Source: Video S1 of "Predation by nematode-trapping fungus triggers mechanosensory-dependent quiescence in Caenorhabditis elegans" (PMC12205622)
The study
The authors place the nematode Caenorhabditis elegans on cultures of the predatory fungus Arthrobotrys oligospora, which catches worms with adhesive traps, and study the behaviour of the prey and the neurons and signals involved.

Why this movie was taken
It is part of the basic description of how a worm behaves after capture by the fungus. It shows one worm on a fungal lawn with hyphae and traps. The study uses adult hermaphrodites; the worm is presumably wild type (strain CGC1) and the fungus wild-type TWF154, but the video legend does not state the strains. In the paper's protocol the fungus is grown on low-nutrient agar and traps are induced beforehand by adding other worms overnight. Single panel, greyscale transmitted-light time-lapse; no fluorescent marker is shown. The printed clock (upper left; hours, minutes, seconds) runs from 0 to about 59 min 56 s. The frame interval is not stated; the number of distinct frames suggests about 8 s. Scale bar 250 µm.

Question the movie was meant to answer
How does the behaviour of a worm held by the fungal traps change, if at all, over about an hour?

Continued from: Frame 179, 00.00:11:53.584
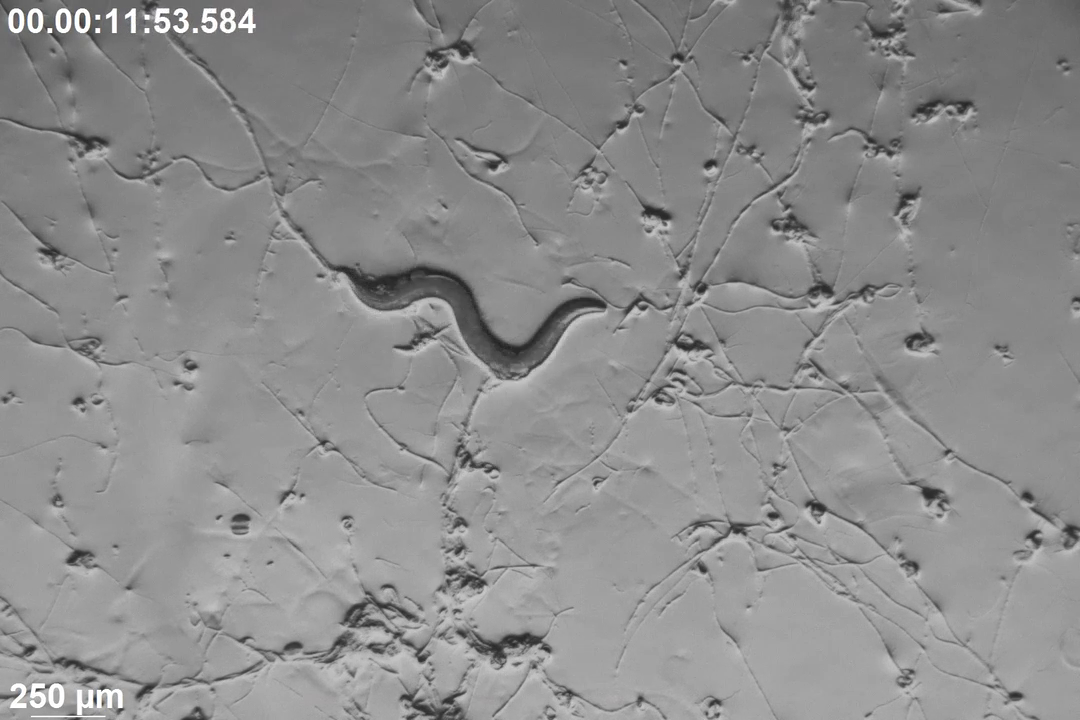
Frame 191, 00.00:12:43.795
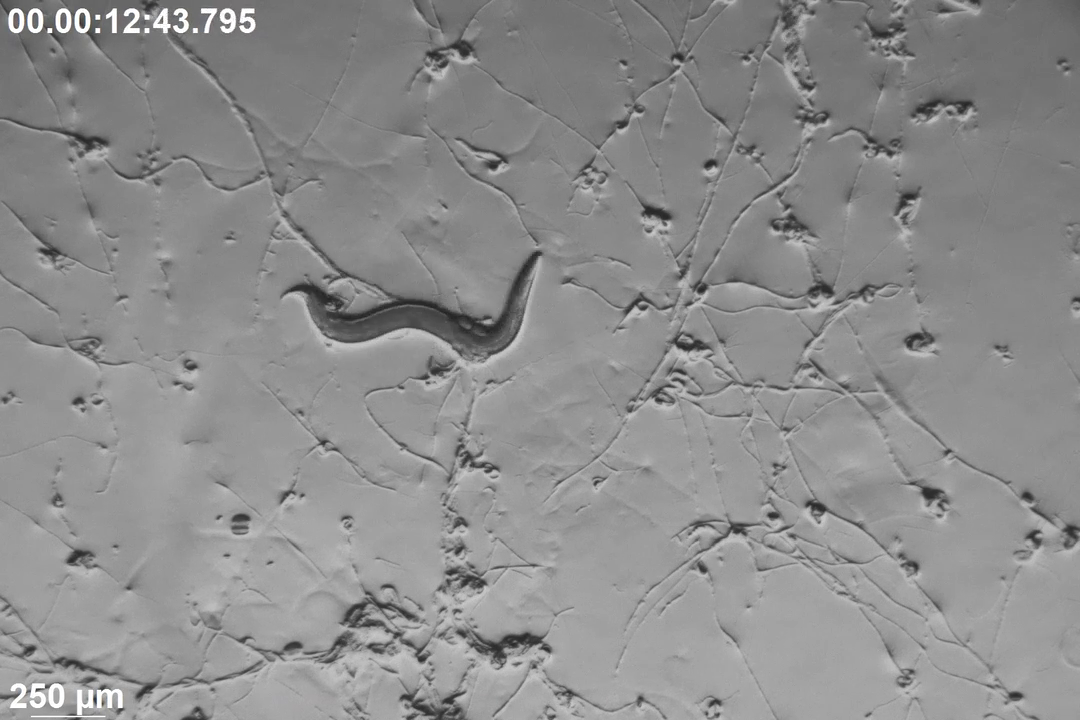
The worm is still fighting nearly thirteen minutes in, and its neuromuscular drive spans the whole body. The head curls into a hook, folds sharply at the first anchor and again brings the nose to the top of the trap column by 12 min 13 s. By 12 min 23 s it has come away, and it then sweeps to the opposite side. This second escape supports the idea that brief nose contact is a poor way for the fungus to gain a hold.

The rear loops stay with the posterior flank as the worm pulls them roughly 200 µm tailward in the last 20–30 seconds, again reversing the earlier drag. Back-and-forth travel fits slack, flexible tethers better than steady creep.

From 12 min 33 s two smooth ovals of egg size lie on the egg-bearing flank, opposite the first anchor. They may be a second pair, since the first ovals had by 12 min 3 s come to lie beside the rear loops, or the first pair may have slid back along the body. Either way, wet eggs seem to stick loosely to the cuticle and shift as the worm bends. Quiescence has not visibly begun.

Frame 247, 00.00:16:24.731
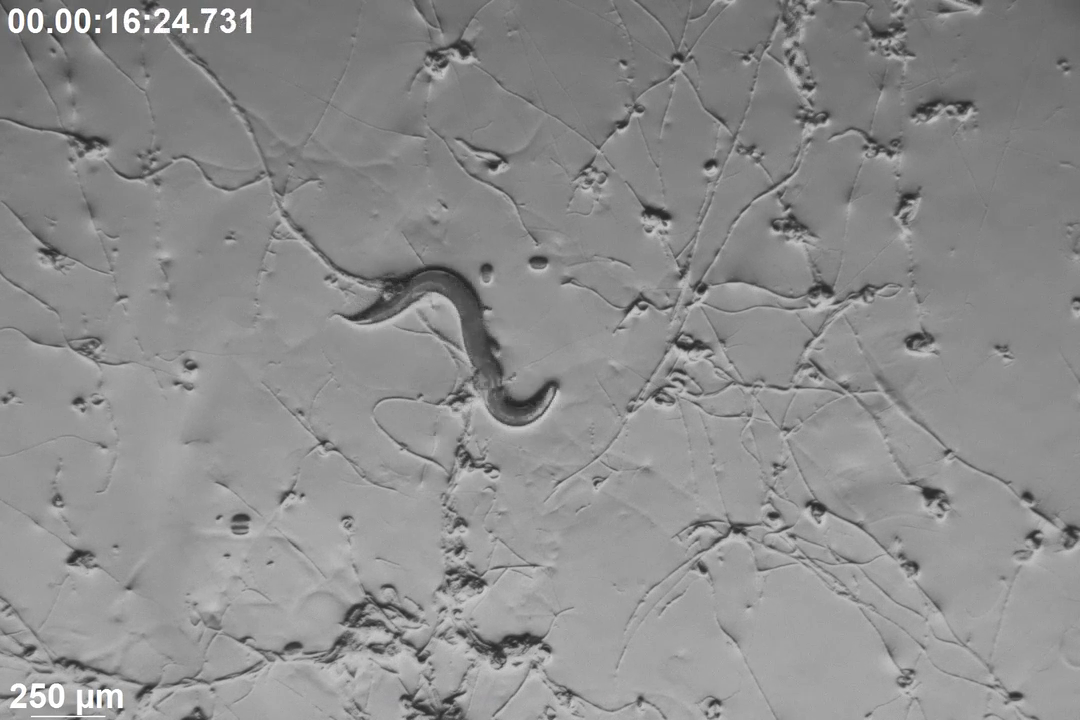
The struggling worm has laid eggs. By 13 min 4 s the two ovals have left its flank and lie on bare agar beside it, with the size and shape of *C. elegans* embryos. They are free bodies, not fixed loops: the sweeping head shoves first one and then the other aside by about 40–60 µm before 14 min. Other work shows that eggs come in short bouts, typically 3–5 in about two minutes, started by HSN neurons and released by vulval muscles that fire in phase with body bends (PMC5142809). Thrashing could therefore help expel eggs, through that motor input or by raising internal pressure.

The worm is still fighting: its head side curls, extends, folds completely back by 15 min 54 s and hooks again. From 16 min 4 s new bumps appear on the same flank just behind the level of the first anchor, probably the next eggs emerging.

The rear hold moves headward by roughly 150 µm by 14 min 34 s, then barely shifts, while the tail changes little. Tighter restraint could explain that, or weaker posterior effort, which would mean that the decline starts at the back.

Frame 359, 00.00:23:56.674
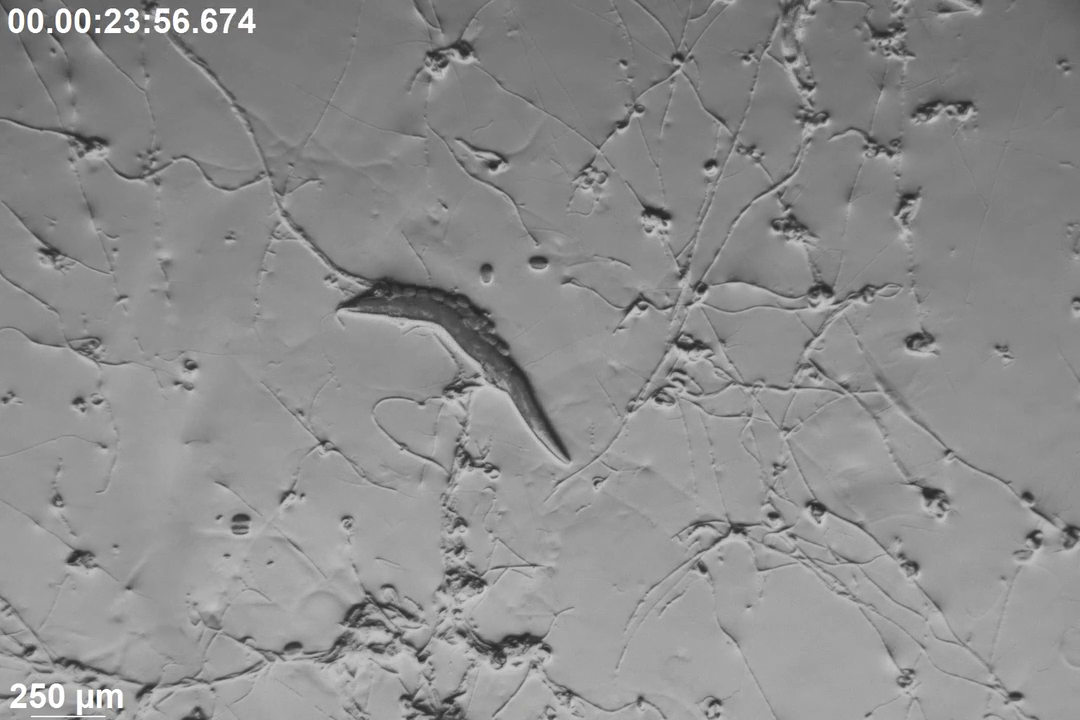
The worm enters quiescence, and it does so within about a minute: it still bends its head and midbody deeply at 19 min 45 s, makes one last head hook at 20 min 15 s, and is nearly straight from then on. The rear goes quiet earlier, since from about 18 min the midbody hardly changes while the head still curls and reaches the trap column at 18 min 55 s. The stillness is not complete. Around 23 min the tail and rear body bend sharply into a hook, hold it for some 40 seconds and let go by 23 min 46 s, so posterior muscle is not paralysed. This resembles *C. elegans* sleep, in which RIS and ALA suppress movement, but fatigue or partial fungal paralysis could look similar.

Egg-laying speeds up just before the stillness. The row on the flank grows from four eggs at 17 min 35 s to about eleven by 21 min, while the first ones drift back toward the rear hold. That exceeds the usual 3–5 per bout (PMC5142809), so capture probably triggers emptying of the uterus. The row then stops growing as movement stops. Other work finds egg-laying reduced in stress-induced sleep (PMC12308320), though the uterus may simply be nearly empty. Both fungal holds persist, and the body has not collapsed.

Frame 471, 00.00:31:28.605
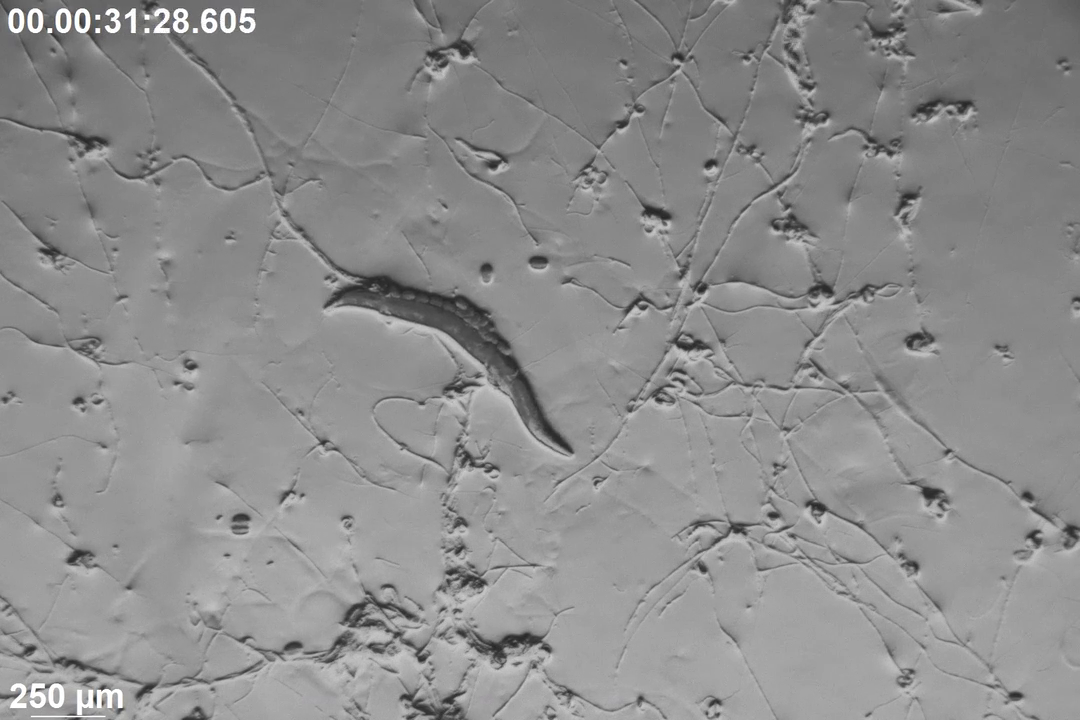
The worm stays quiescent for another seven and a half minutes, but this is reduced movement, not immobility. The two holds stay put to within a few micrometres, so the muscles no longer pull hard on the tethers. The tail and rear body nevertheless shift slightly in most ten-second steps. The midbody flattens and arches by some 30 µm until about 26 min, then the rear straightens slowly outward. Small, irregular movements followed by slow straightening fit muscles with low, fluctuating drive that are gradually relaxing.

The head is the quieter end. It makes one slight bend at about 28 min 48 s, and by 30 min 18 s it bends shallowly toward the egg-bearing flank and holds that bend, its tip displaced by a few tens of micrometres. A straight head that acquires and keeps a bend needs one-sided contraction, which argues against complete paralysis. Low neural drive, as in sleep, fits this state, but so do fatigue and partial paralysis; rapid recovery after a stimulus would favour sleep.

The egg row shows no clear addition, so laying has probably stopped. The body remains full; any hyphae growing inside would be hidden at this resolution.

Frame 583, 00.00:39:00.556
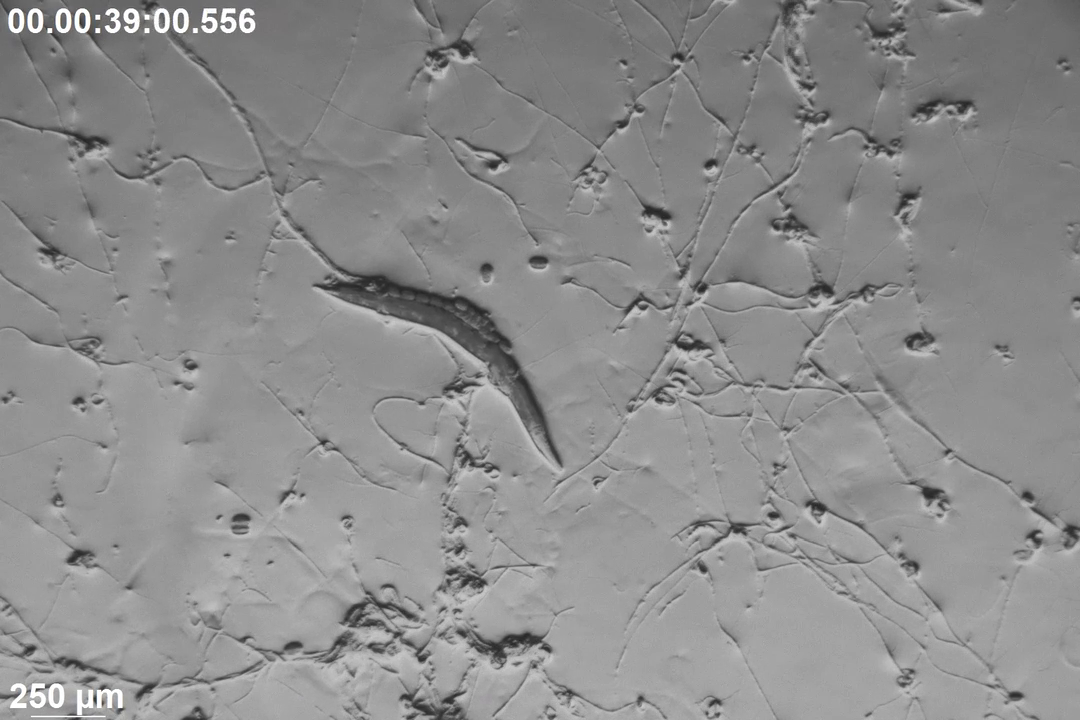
The worm interrupts its quiescence with a short bout of movement at both ends, then becomes stiller than before. The tail flicks at 31 min 49 s, and by 32 min 29 s the head has left its shallow bend, carrying its tip about 90 µm away from the egg-bearing flank. At 33 min 29 s the head bends back toward the eggs by about 90 µm, and ten seconds later it has bent to the opposite side. Passive straightening cannot bend the head one way and then the other, so muscles on both sides of the head still contract on command. Such a brief bout is what interrupts *C. elegans* sleep in other work, but it could also be residual activity in a failing worm.

From about 34 min the worm keeps nearly the same posture, with its midbody and both holds visibly unchanged. The tail has straightened outward, and its small movements become much rarer than before, so the rear of the animal is quieting further. The head tip looks faint after the bout and sharpens gradually by about 37 min 40 s, perhaps because the head was lifted off the agar and resettled.

The egg row gains nothing and the outline remains full, so no large loss of turgor is visible.

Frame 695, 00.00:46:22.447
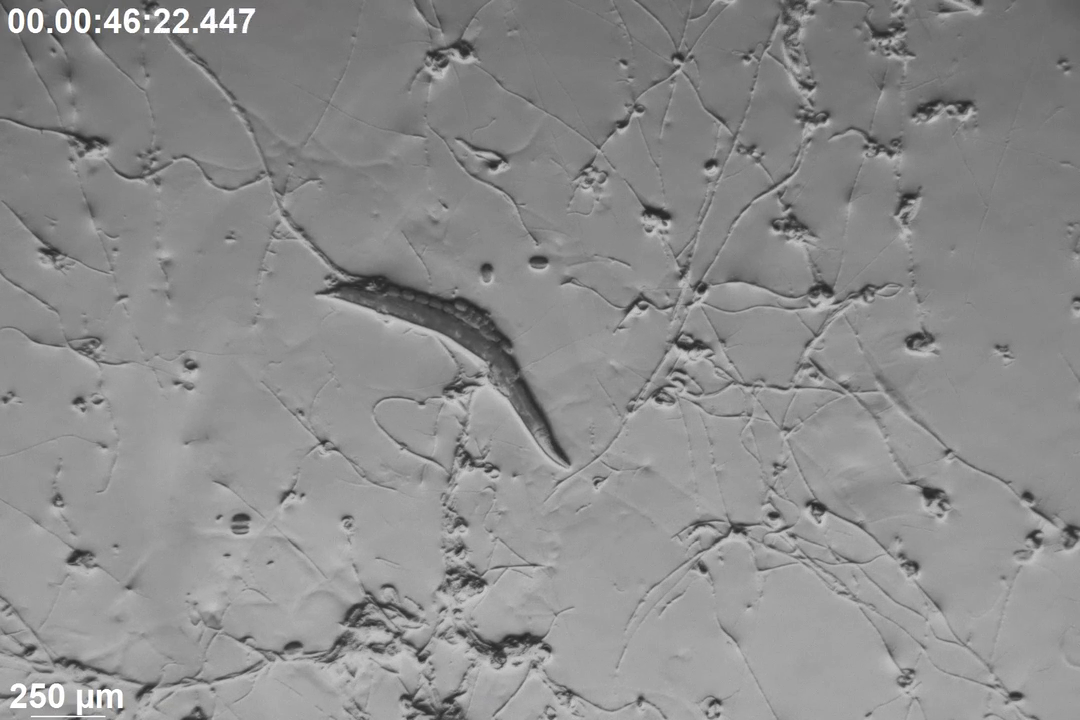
The worm remains quiescent, but its head muscles can still contract. After eight still minutes the head bends within ten seconds, straight at 41 min 51 s and bent toward the egg-bearing flank at 42 min 1 s, moving its tip about 50–60 µm. It holds most of that bend for some two and a half minutes, relaxes by about 44 min 50 s, and regains a shallow bend by 45 min 42 s.

Passive straightening cannot easily explain a straight head acquiring a bend and keeping it while both fungal holds stay put. Sustained one-sided contraction is more likely, which argues against complete paralysis of the head.

The tail does not move in the step when the head bends; its tip shifts by only about 20 µm over the following minute. The movement is therefore mainly local to the head, which lies free beyond the first anchor, and not a clear whole-body bout. That fits a worm whose rear is held, relaxed or partly paralysed, as well as brief arousal during sleep. The midbody and egg row do not visibly change, and the outline stays full. Any internal fungal growth would remain hidden.

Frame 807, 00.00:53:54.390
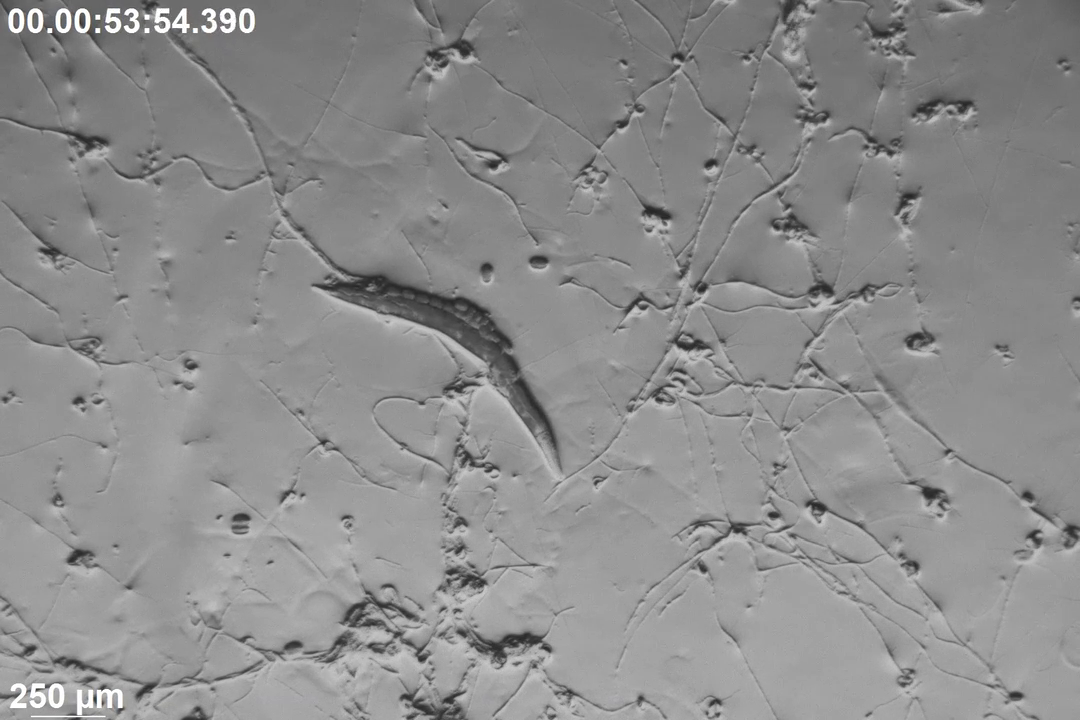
The worm remains quiescent, reaching its stillest spell, and then its head briefly stirs. By 47 min 42 s the head has lost what remained of its bend, carrying its tip about 40–50 µm, and over the same minute and a half the tail tip drifts outward by roughly 35 µm. Passive relaxation, with turgor and elastic cuticle pushing the body straight, could explain both. From about 49 min 20 s to 51 min almost nothing moves at either end.

At 51 min 34 s the head bends toward the egg-bearing flank by about 65 µm and is straight again ten seconds later. It does the same at 53 min 34 s. Bends that come and go within seconds need active contraction, so head motor neurons and muscle are still working half an hour after the struggle ended. The tail, midbody and both fungal holds do not move with them.

The head's short bouts out of near-complete stillness fit sleep with brief arousals. The silent rear fits the same state, but also local fatigue or paralysis behind the holds, and only a test of arousal would separate these. The egg row gains no clear addition and the outline stays full.

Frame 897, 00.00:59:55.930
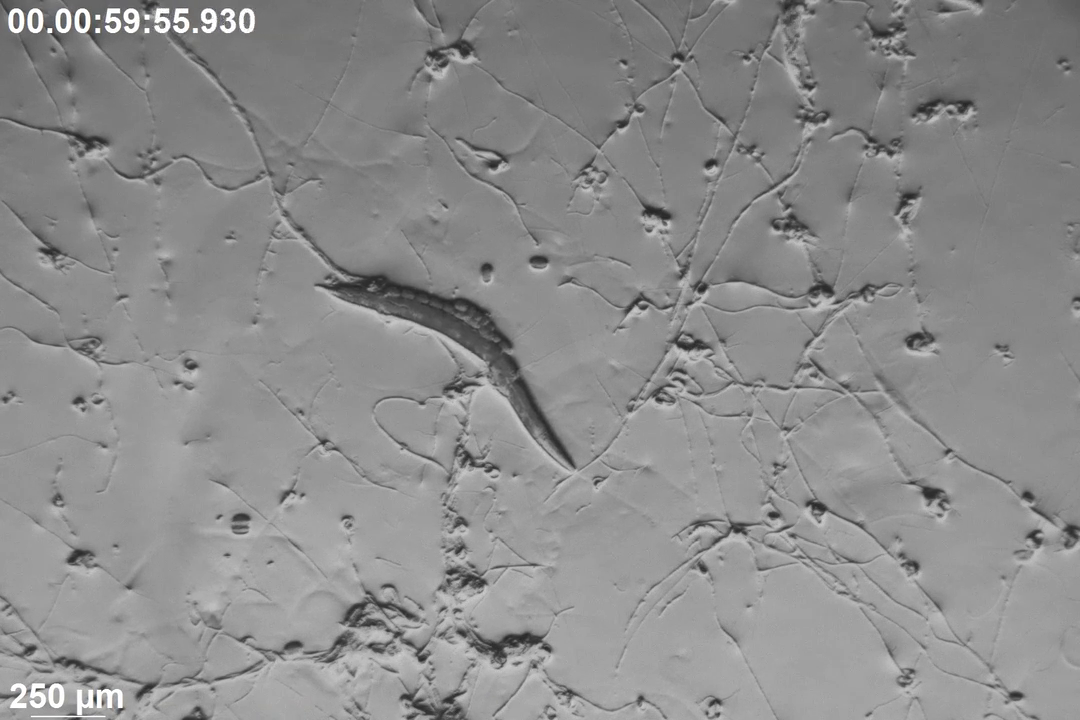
The worm ends the hour with its body quiet but its head increasingly active. The head bends toward the egg-bearing flank by 55 min 25 s and further by 55 min 55 s, folds sharply to the opposite side from about 56 min 15 s to 57 min 5 s, carrying its tip about 150 µm, and swings strongly back ten seconds later. It is nearly straight by 57 min 45 s, bends shallowly once more at 58 min 45 s, then rests. The tip looks faint mid-fold, probably because it was moving or lifted off the agar.

These alternating bends are the strongest evidence that head motor circuits and muscles on both sides still work. The head moves clearly in about half of the ten-second steps here, against roughly one in ten between 24 and 46 min, so suppression of the head is lifting. That fits sleep growing lighter, and does not fit steadily spreading paralysis of the head or exhausted head muscle. The midbody, tail and both holds barely move, so restraint, fatigue or paralysis farther back remains possible.

Over the hour, vigorous struggle gives way at about 20 min to lasting quiescence of the body, broken by bouts mostly of the head. The outline remains full, but only an arousal test could establish sleep.

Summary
The fungus holds the worm with adhesive traps on flexible hyphae, while the worm pulls against them with body-wall muscles working on a pressurised body. At the start the worm pivots around an anchor a third of the way back from its presumed head. By 2 min 11 s it has probably gained a second hold, when thrashing pressed its posterior flank onto another trap cluster. It thrashes strongly for roughly the next 17 minutes, dragging the holds back and forth without breaking free. Probable eggs appear on its flank from 11 min 33 s; two are left on the agar by 13 min 4 s, and about eleven line the flank by 21 min. Strong bending ends within about a minute, near 20 min. The body then stays nearly straight to 59 min 56 s. The tail hooks once at about 23 min and its small movements fade after about 32 min, while the head bends briefly at about 30, 33½, 42, 51½ and 53½ min and repeatedly from 55 to 57½ min. The outline remains full, and any fungal invasion is hidden. Suppression by sleep neurons, fatigue and fungal paralysis could each reduce movement.

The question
The movie clearly shows that behaviour changes: this worm goes from vigorous struggle to lasting quiescence. Deep bends change in every ten-second step until 19 min 45 s; after a last head hook at 20 min 15 s the head and midbody lie nearly straight. The midbody and both holds at 31 min 28 s and 59 min 56 s are almost unchanged, so the stillness of the body lasts. It answers only partly what this state is. Opposite head bends at 33 min 29–39 s and at 56–57 min argue against complete head paralysis, and the head's greater activity in the last minutes fits lightening sleep better than spreading paralysis there. But nobody tests arousal, there is one worm and no uncaptured control, and capture precedes the clock.

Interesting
1. The worm lays a burst of eggs while struggling, about seven of them between 17½ and 21 min, and stops as it goes quiet. A usual bout gives 3–5 eggs (PMC5142809), and egg-laying falls in stress-induced sleep (PMC12308320). Capture may trigger the vulval circuit, bending may squeeze eggs out, and the uterus may then be nearly empty. The eggs are fairly certain; the cause is not. Compare laying in captured, glued and free worms, with HSN calcium imaging and HSN-ablated animals.

2. Thrashing probably helps the fungus, pressing fresh cuticle onto a second trap, whereas several probable nose contacts (about 11½, 12, 17 and 19 min) end in escape. Contact area or load may decide adhesion. I am moderately sure of the second hold, less of the rule. Measure pull-off force against contact area and duration, and count holds on paralysed worms.

3. Head and rear part company during quiescence: the rear moves often until about 32 min and then falls almost silent, while the head goes on bending, mostly without the tail, and becomes more active near the end. The rear may be held by the traps, relaxed, or locally paralysed around the fungal holds. The pattern is clear in this worm; its origin is not. Image RIS, ALA and muscle calcium along the body, test touch at head and tail, and label hyphae to time penetration.

